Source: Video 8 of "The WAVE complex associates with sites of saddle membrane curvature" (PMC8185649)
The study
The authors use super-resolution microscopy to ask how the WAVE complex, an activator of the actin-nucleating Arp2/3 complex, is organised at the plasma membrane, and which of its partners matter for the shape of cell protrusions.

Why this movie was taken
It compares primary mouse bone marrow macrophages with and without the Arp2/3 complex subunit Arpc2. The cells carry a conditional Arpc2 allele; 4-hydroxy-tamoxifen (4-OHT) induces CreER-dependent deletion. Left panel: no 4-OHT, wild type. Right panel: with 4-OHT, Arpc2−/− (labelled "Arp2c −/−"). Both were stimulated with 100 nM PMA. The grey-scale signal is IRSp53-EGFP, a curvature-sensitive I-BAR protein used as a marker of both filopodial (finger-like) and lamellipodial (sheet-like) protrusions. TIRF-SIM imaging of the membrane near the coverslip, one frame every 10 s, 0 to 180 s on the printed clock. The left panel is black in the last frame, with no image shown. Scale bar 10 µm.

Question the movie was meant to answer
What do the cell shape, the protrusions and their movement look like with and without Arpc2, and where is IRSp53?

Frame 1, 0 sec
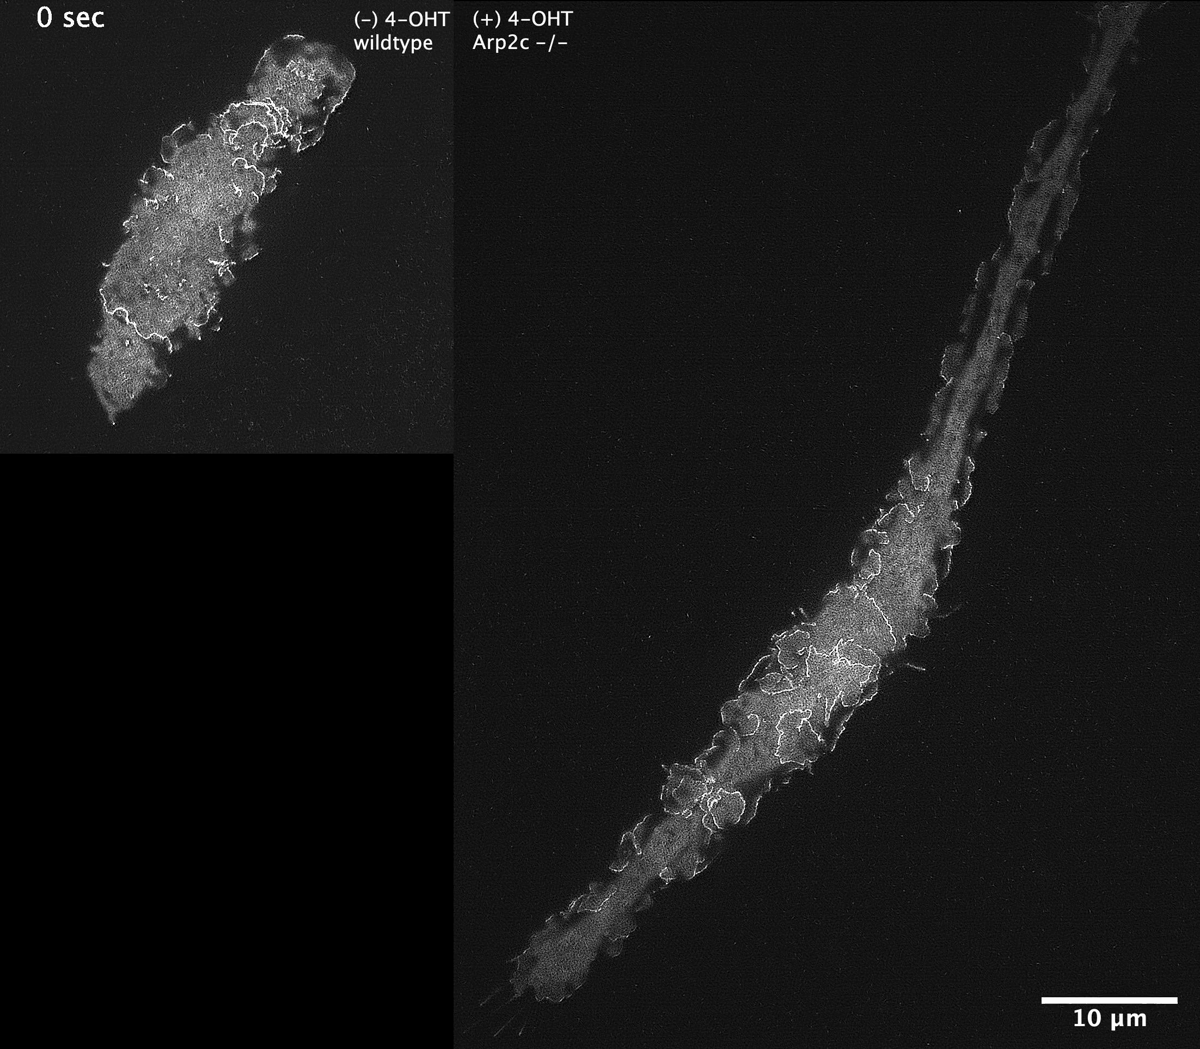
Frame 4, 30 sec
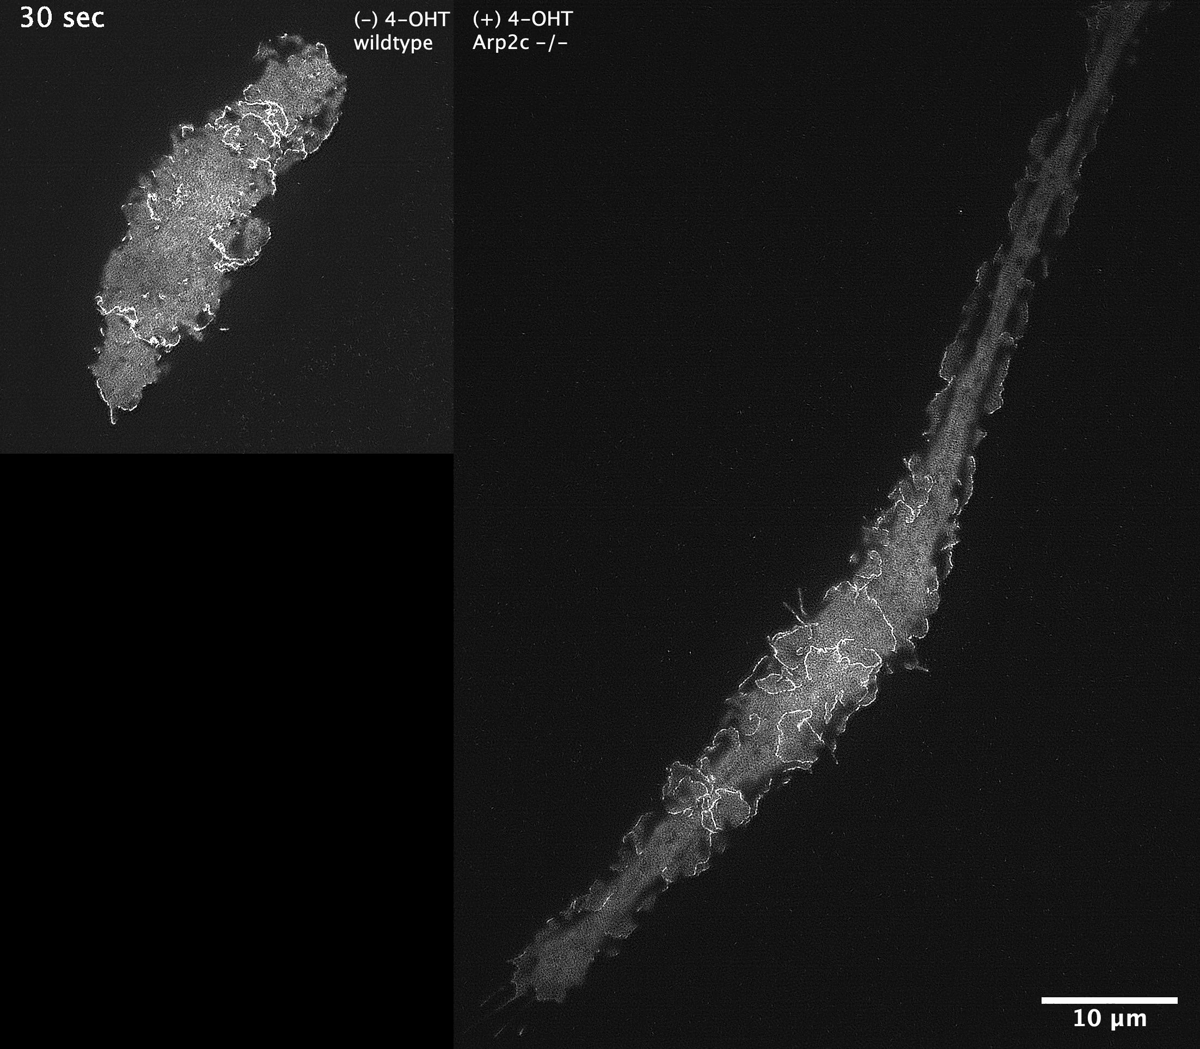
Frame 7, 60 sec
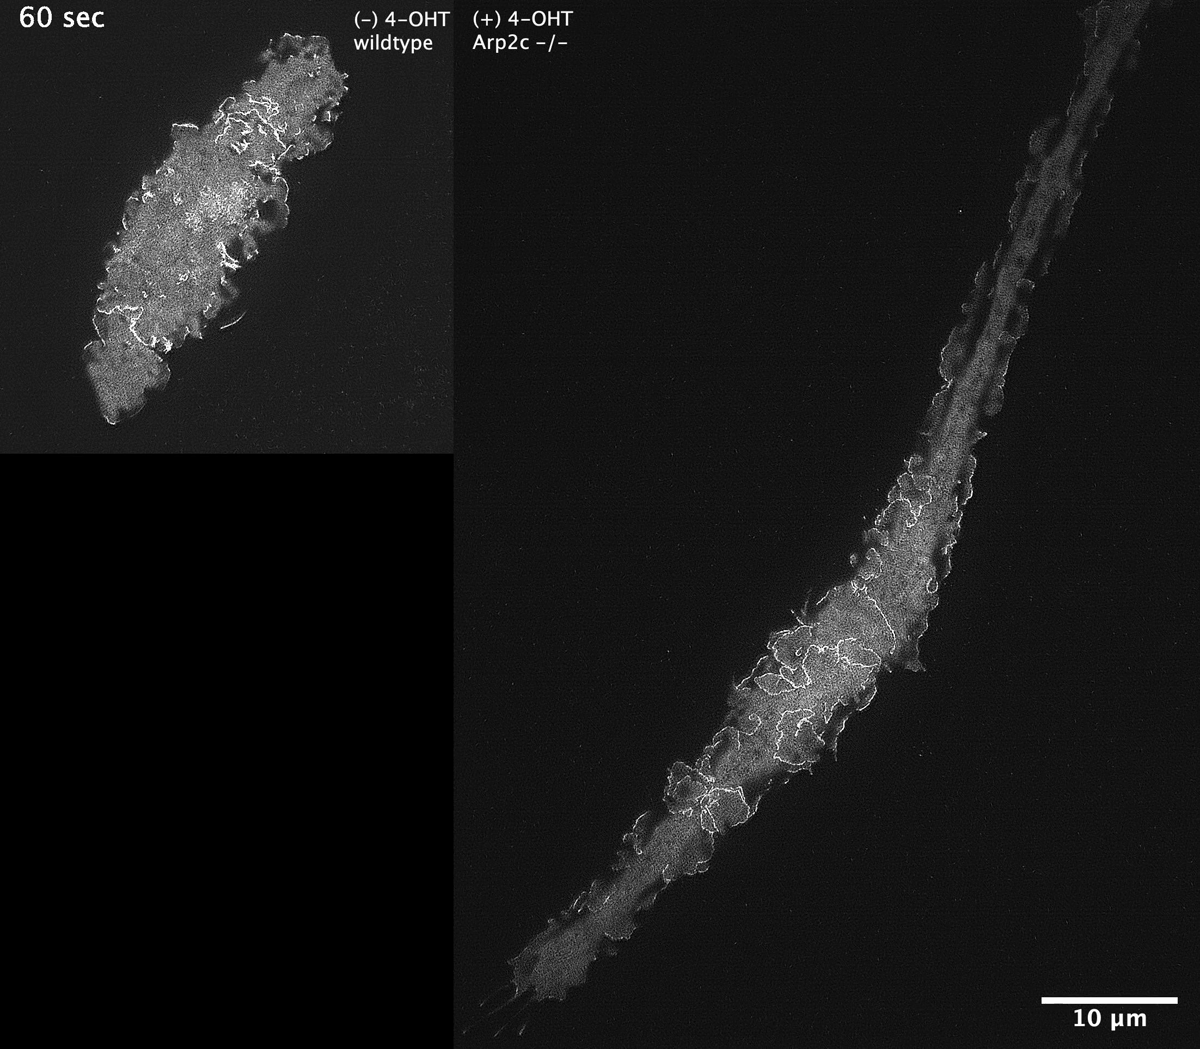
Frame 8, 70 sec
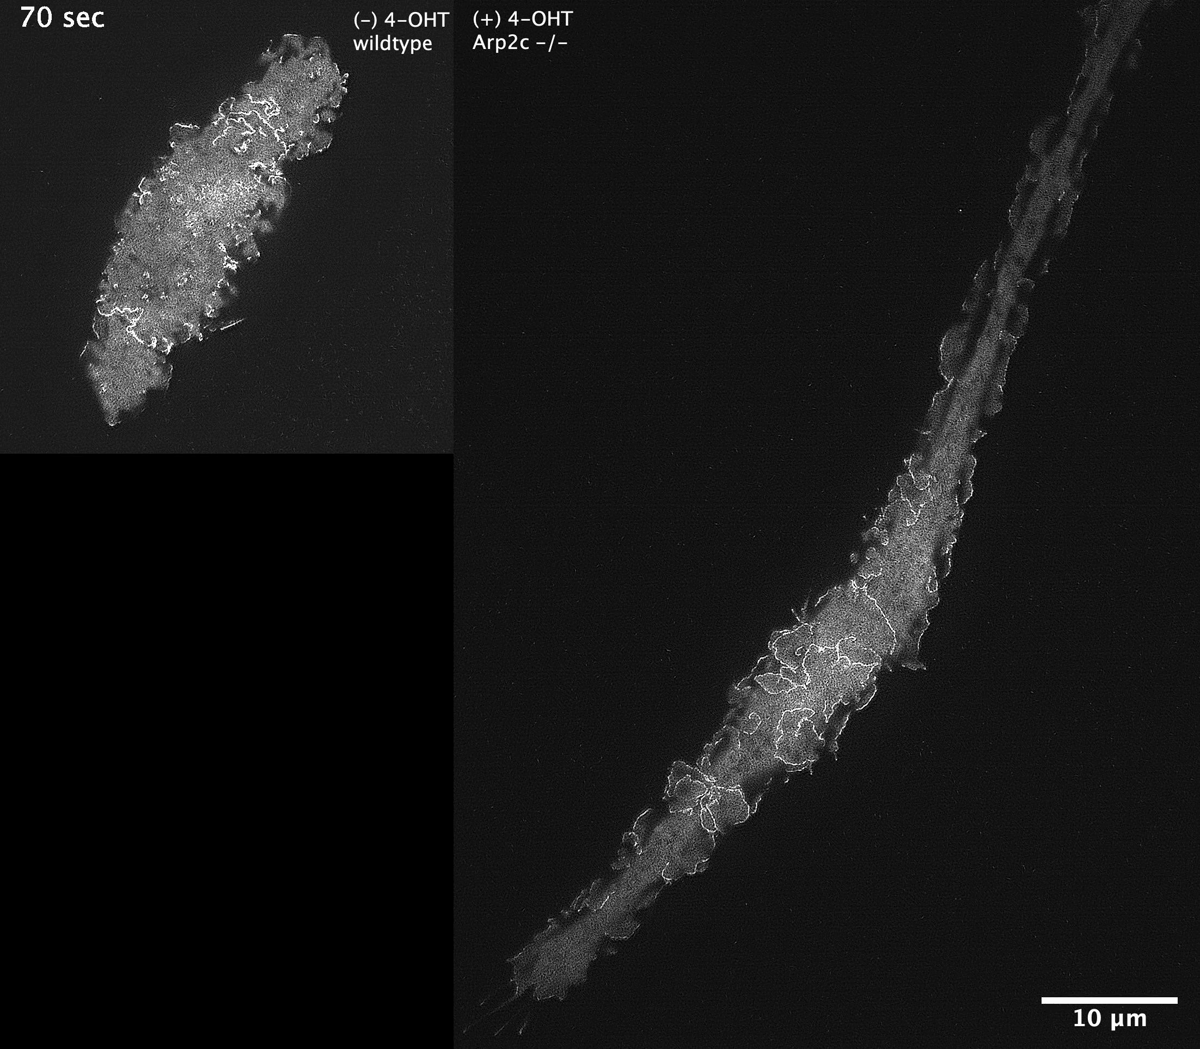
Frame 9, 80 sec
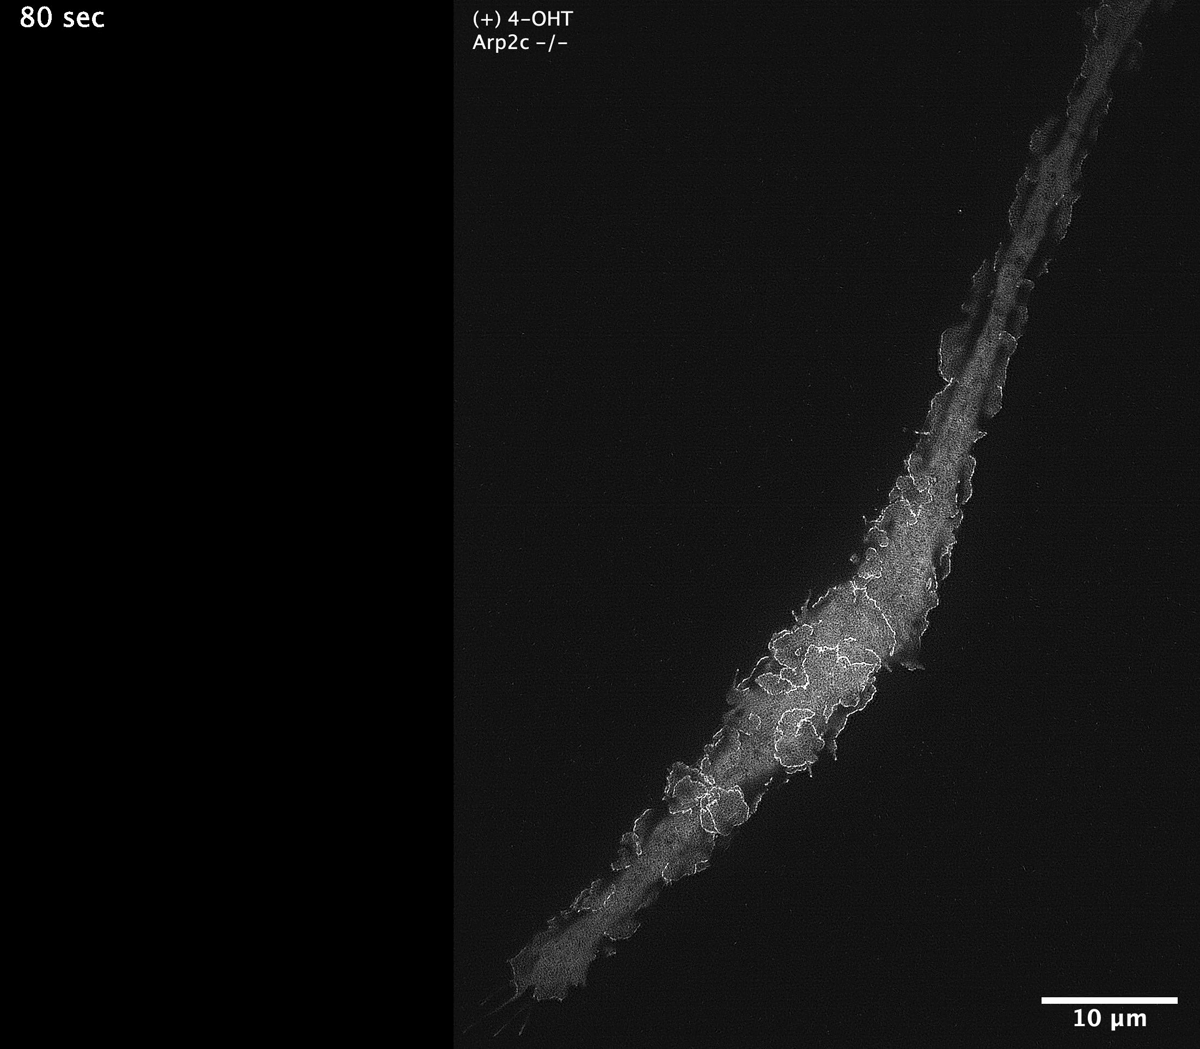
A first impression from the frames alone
Rounded, IRSp53-rimmed sheet-like lobes persist and slowly enlarge without Arpc2. Seen: lobes with a continuous curved IRSp53 border are present from the first frame. Several enlarge over tens of seconds (thin arm at 30–80 s, far arm at 100–140 s, tip pad at 110–140 s), and none becomes a broad front. Known: branched actin is normally considered necessary for lamellipodia, and its loss usually leaves mainly spikes. Inference: a sheet-shaping step may survive loss of branching, for example WAVE or IRSp53 organising linear filaments, or membrane filling in by pressure. Residual Arpc2 is the main ordinary alternative. The surprise is that protrusion shape is partly kept while speed and width are lost.

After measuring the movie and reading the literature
Sheet-like lobes form without Arpc2, as published
In the one filmed macrophage treated to delete Arpc2, small rounded sheets edged with IRSp53 persist and some slowly grow, which the source paper already filmed, measured in ten cells and reported.

The cause of these lobes is untested in this movie: neither actin, WAVE nor leftover Arpc2 was imaged in the filmed cell, and there is only one Arpc2-deleted cell.

What is seen is clear enough. Losing Arp2/3, the machine that branches actin, is expected to cost a cell its lamellipodia. This macrophage is drawn out into a thin arm, yet 14 to 17 sheet-like patches, about 1.1 µm wide, flank it in the first, middle and last frames examined, edged by IRSp53. A few thin fibres remain at the tip. Drift and bleaching are too small to make them.

Slow enlargement holds for two of the three episodes named. A thin-arm lobe grew from 8.6 to 10.8 µm2 and partly withdrew; a tip notch filled from 1.3 to 2.4 µm2 behind a fresh rim that then partly faded. The far-arm bulge appeared mostly in one frame, and its opposite flank shrank. Across the cell, 6 of 17 to 11 of 21 gains, depending on threshold, came mainly in a single 10 s step, against 1 or 2 of 9 or 10 in the wild-type cell. Some are probably membrane entering the TIRF layer, and some may be segmentation. Area gained per outline was 0.086 µm against 0.268 µm per minute, one cell each.

The pattern recurs in two of two ARP2-null neutrophil-like cells in other movies, while the one WAVE-null cell is mainly spiky by eye. My automatic score failed to show that contrast. The best reading is WAVE-guided sheet building that tolerates loss of most Arp2/3. IRSp53 as the shaper fits poorly, since WAVE localises without it. The serious rival is leftover Arp2/3: the paper's blot keeps a faint Arpc2 band, and near-complete Arp3 loss in fibroblasts did abolish lamellipodia. Bleb-like pseudopods also have precedent.

The central claim is not new. The source abstract says sheets survive in ARP2-null but not WAVE-null cells; the results describe elongated Arpc2-deleted macrophages with slowly extending sheets and cite this video. Figure 7 shows what appears to be the same cell and plots lower width and speed for ten cells per condition. What is left, stop-start growth of single lobes, rests on two followed lobes without a fair control. I score the finding as real in part, and already reported.

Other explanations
1. Residual Arp2/3 (about 0.27). For: faint Arpc2 band and faint ARP2 signal in the blots; the filmed cell was not checked; near-complete Arp3 loss in fibroblasts abolished lamellipodia. Against: elongated shape and about threefold lower area gain suggest substantial loss. Not excluded.

2. Existing membrane settling into the TIRF field (about 0.13 as the whole explanation; probable for some events). For: 6/17, 11/21 or 9/23 null gains are mainly single-frame, against 1-2 of 9-10 in wild type; dark gaps between lobes and arm; the frame-14 patch appeared over weak haze. Against: two followed episodes advance in successive steps of at most 0.47 µm, apart from one 0.56 µm step in the arm window at frame 14. No axial data, so not separable event by event.

3. Blebs or unstable pseudopods (about 0.04). For: rounded outline and precedent after Arp2/3 inhibition (PMC4072770). Against: IRSp53-edged flat lobes, and F-actin behind WAVE edges in ARP2-null dHL60 cells. No actin channel here.

4. Display, drift or bleaching artefact (about 0.01): checks.

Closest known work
Nearest: PMC8185649 (opened), the source. Same movie, same claim, same comparison with n = 10 cells per condition. Nothing in the first reader's central claim is left as new; only single-lobe timing in one cell is extra.

PMC7882613 (opened passages): tamoxifen-induced Arp3 deletion in fibroblasts. Same kind of inducible Arp2/3 loss; opposite outcome, lamellipodia and ruffles abolished and spreading by filopodia. Cell type, subunit and depletion differ.

PMC4072770 (opened passages): Arp2/3 inhibition or Arp3 silencing in MCF10A removes stable lamellipodia and leaves blebs and unstable pseudopods. Similar in that protrusion survives; shape, scale and cell type differ.

PMC9511706 (abstract only): lamellipodia-like structures without WAVE complex but with Arp2/3; the converse.

Rotty 2015 and 2017, cited by the source for these cells, were not found in the open searches and not read.

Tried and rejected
First segmentation followed the out-of-focus halo; replaced by tighter thresholds. The first tip and 'farR' boxes and the 'tipnew' strip missed their structures; remeasured. The opening-based spikiness score failed its positive control (did not flag the visibly spiky WAVE-null cell) and is not used. The patch-width count removes thin structures by design, so it cannot count spikes. Whole-cell step test went against uniformly slow growth and lowered the main probability. Searches for Rotty's macrophage papers and Graziano 2019 did not return them.

